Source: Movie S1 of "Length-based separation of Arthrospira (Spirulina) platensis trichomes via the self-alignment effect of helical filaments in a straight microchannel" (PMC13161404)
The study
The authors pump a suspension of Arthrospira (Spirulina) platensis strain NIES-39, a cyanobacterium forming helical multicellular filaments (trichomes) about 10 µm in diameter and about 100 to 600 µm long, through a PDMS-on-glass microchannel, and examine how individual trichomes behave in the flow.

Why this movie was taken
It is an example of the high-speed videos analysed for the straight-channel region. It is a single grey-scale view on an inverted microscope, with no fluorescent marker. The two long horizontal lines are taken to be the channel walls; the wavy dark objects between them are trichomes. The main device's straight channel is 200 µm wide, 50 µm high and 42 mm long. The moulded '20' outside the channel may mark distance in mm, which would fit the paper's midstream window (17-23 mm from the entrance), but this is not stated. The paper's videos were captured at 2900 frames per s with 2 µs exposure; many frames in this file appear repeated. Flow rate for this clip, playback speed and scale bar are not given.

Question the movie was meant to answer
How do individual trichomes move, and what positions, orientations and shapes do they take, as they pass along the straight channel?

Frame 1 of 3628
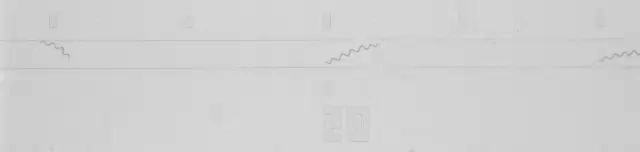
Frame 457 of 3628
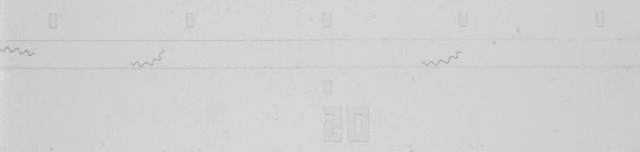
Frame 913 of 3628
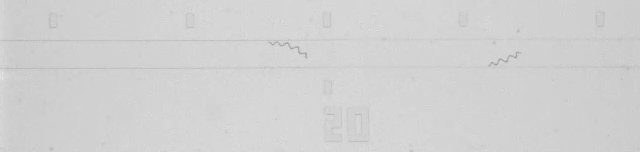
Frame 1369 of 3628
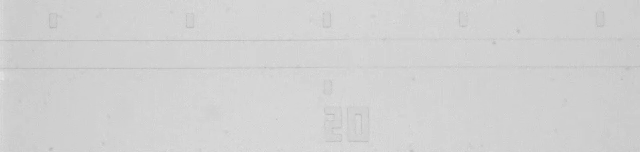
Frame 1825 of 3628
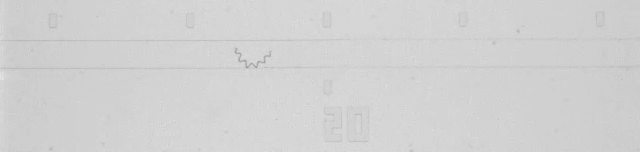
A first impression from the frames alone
Long trichomes snake between walls with the same end apparently always leading. Long trichomes alternate between the two mirrored slants through U and arch shapes, and the front end seems to stay ahead. One made a U, an arch and a second U in turn (736, 771, 806). Rigid rods in shear are known to tumble end over end, and flexible fibres can turn over in a snake-like way. Here the opposite shears in the two halves appear to convert tumbling into a repeating zigzag. If so, the leading end is a persistent label even though the cells are not steering. The background does not describe such a cycle.

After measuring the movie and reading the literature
Long Spirulina swing downstream, same end apparently leading
Some helical cyanobacterial filaments pushed through a narrow channel swing from one diagonal to the other, usually by folding into a U or an arch, and in 16 of 17 cases the evidence favours the same tip staying in front, although no filament was seen to repeat a whole cycle.

Two tests this claim needs could not be run. The tips could not be followed at full frame rate, because only every seventh file frame was available, and the view of about 4.7 mm was too short for any tracked trichome to finish a cycle: the largest excursion was 287 degrees. What follows is therefore strong for end order within one swing and weak for a repeating cycle.

Of 62 isolated trichomes tracked, 17 switched from one diagonal to its mirror image, including 13 of the 20 longest. Seven long ones did not, and two of those were steady C shapes with no leading end. Thirteen of the 17 folded clearly into a U or arch; only four showed both. Sequences inspected by eye at frames 1-29, 687-743 and 736-799 show the folding.

Do the ends trade places? In 166 frames of the switchers the ends were never closer than 21.5 px along the flow. At 17 of 18 reversals an exchange would need one end to move faster than the 80 px per step that any same-end match reached. This limit depends partly on the matching, and the peak fluid speed is unknown. A front-to-back darkness difference kept its direction in 13 of 14 testable trichomes (p = 0.0002); three were not testable. Before trend removal, two of 14 were negative and one was near zero. The shortest switcher, 189 um, failed both identity tests, so the claim is kept for 16 of 17.

Other evidence goes against the reading. With fixed ends, the fold at frames 757-792 moves back and then forward along the body; with exchange it would travel one way. A simple drag-only filament model sustained no swings in 32 settings, and 15 runs exchanged ends once early.

Slant and bend turned in one sense in 17 of 17 bending tracks, though 20 of 141 steps went backwards and the two measures are not independent. That is a directed sequence, not proof of a cycle.

Passive bending between walls is the likely cause, by inference. The first reader's opposite-shear conversion of tumbling into zigzag is untested. Five runs viewed in S4 and S5, at other channel widths, showed no swing.

The source paper pictures these trichomes as Pattern B and describes Pattern F as oscillatory. Figure 9 and the supplement pages were not opened. The nearest separate paper opened, PMC5687761, bends nanofilaments in oscillating flow. What remains new is the evidence for a kept leading end.

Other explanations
1) Snake turn or tumble with end exchange between kept frames, about 12%. For: one-way fold migration at f757-792, sparse sampling relative to shear, unknown peak fluid speed, and track 57 passing neither identity test. Against: gap census, end speeds, darkness label. 2) Transient relaxation rather than a repeating cycle, about 55%. For: no track completes a cycle, only 4 show both fold types, and the model relaxes. Against: constant phase sense. Compatible with a preserved leading end. 3) Tracking or overlap artefact, about 3%: branched or merged objects excluded, sequences visible by eye. 4) Neighbours driving the swings, about 7%: distance to neighbours not measured. 5) Active gliding: negligible, inferred from about 0.4 mm per kept frame.

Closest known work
PMC13161404 (opened): same data; Pattern B is the class and F a related oscillation; it does not follow end identity or shape order in the parts read. PMC5687761 (opened in passages): nearest separate paper; hydrogel nanofilaments in a 200 x 60 um channel bend and change shape periodically, and the coiling there is not accompanied by tumbling; its flow is oscillatory. What is left as new: mirrored swings in steady flow with evidence for a kept leading end, in 16 of 17 switchers. PMC13706962 (not opened, search listing only): vesicles in confined Poiseuille flow. From memory, not opened: wall-to-wall oscillation of confined fibres, vesicle snaking, actin snake turns; leads only.

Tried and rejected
Full-rate tip tracking: not possible. First filament simulation numerically unstable; the stable one did not reproduce sustained swings, so it counts against the simple mechanism. Raw darkness correlation replaced by one with the common front-back trend removed; the controls were not repeated that way. Literature searches returned no close open-access match.

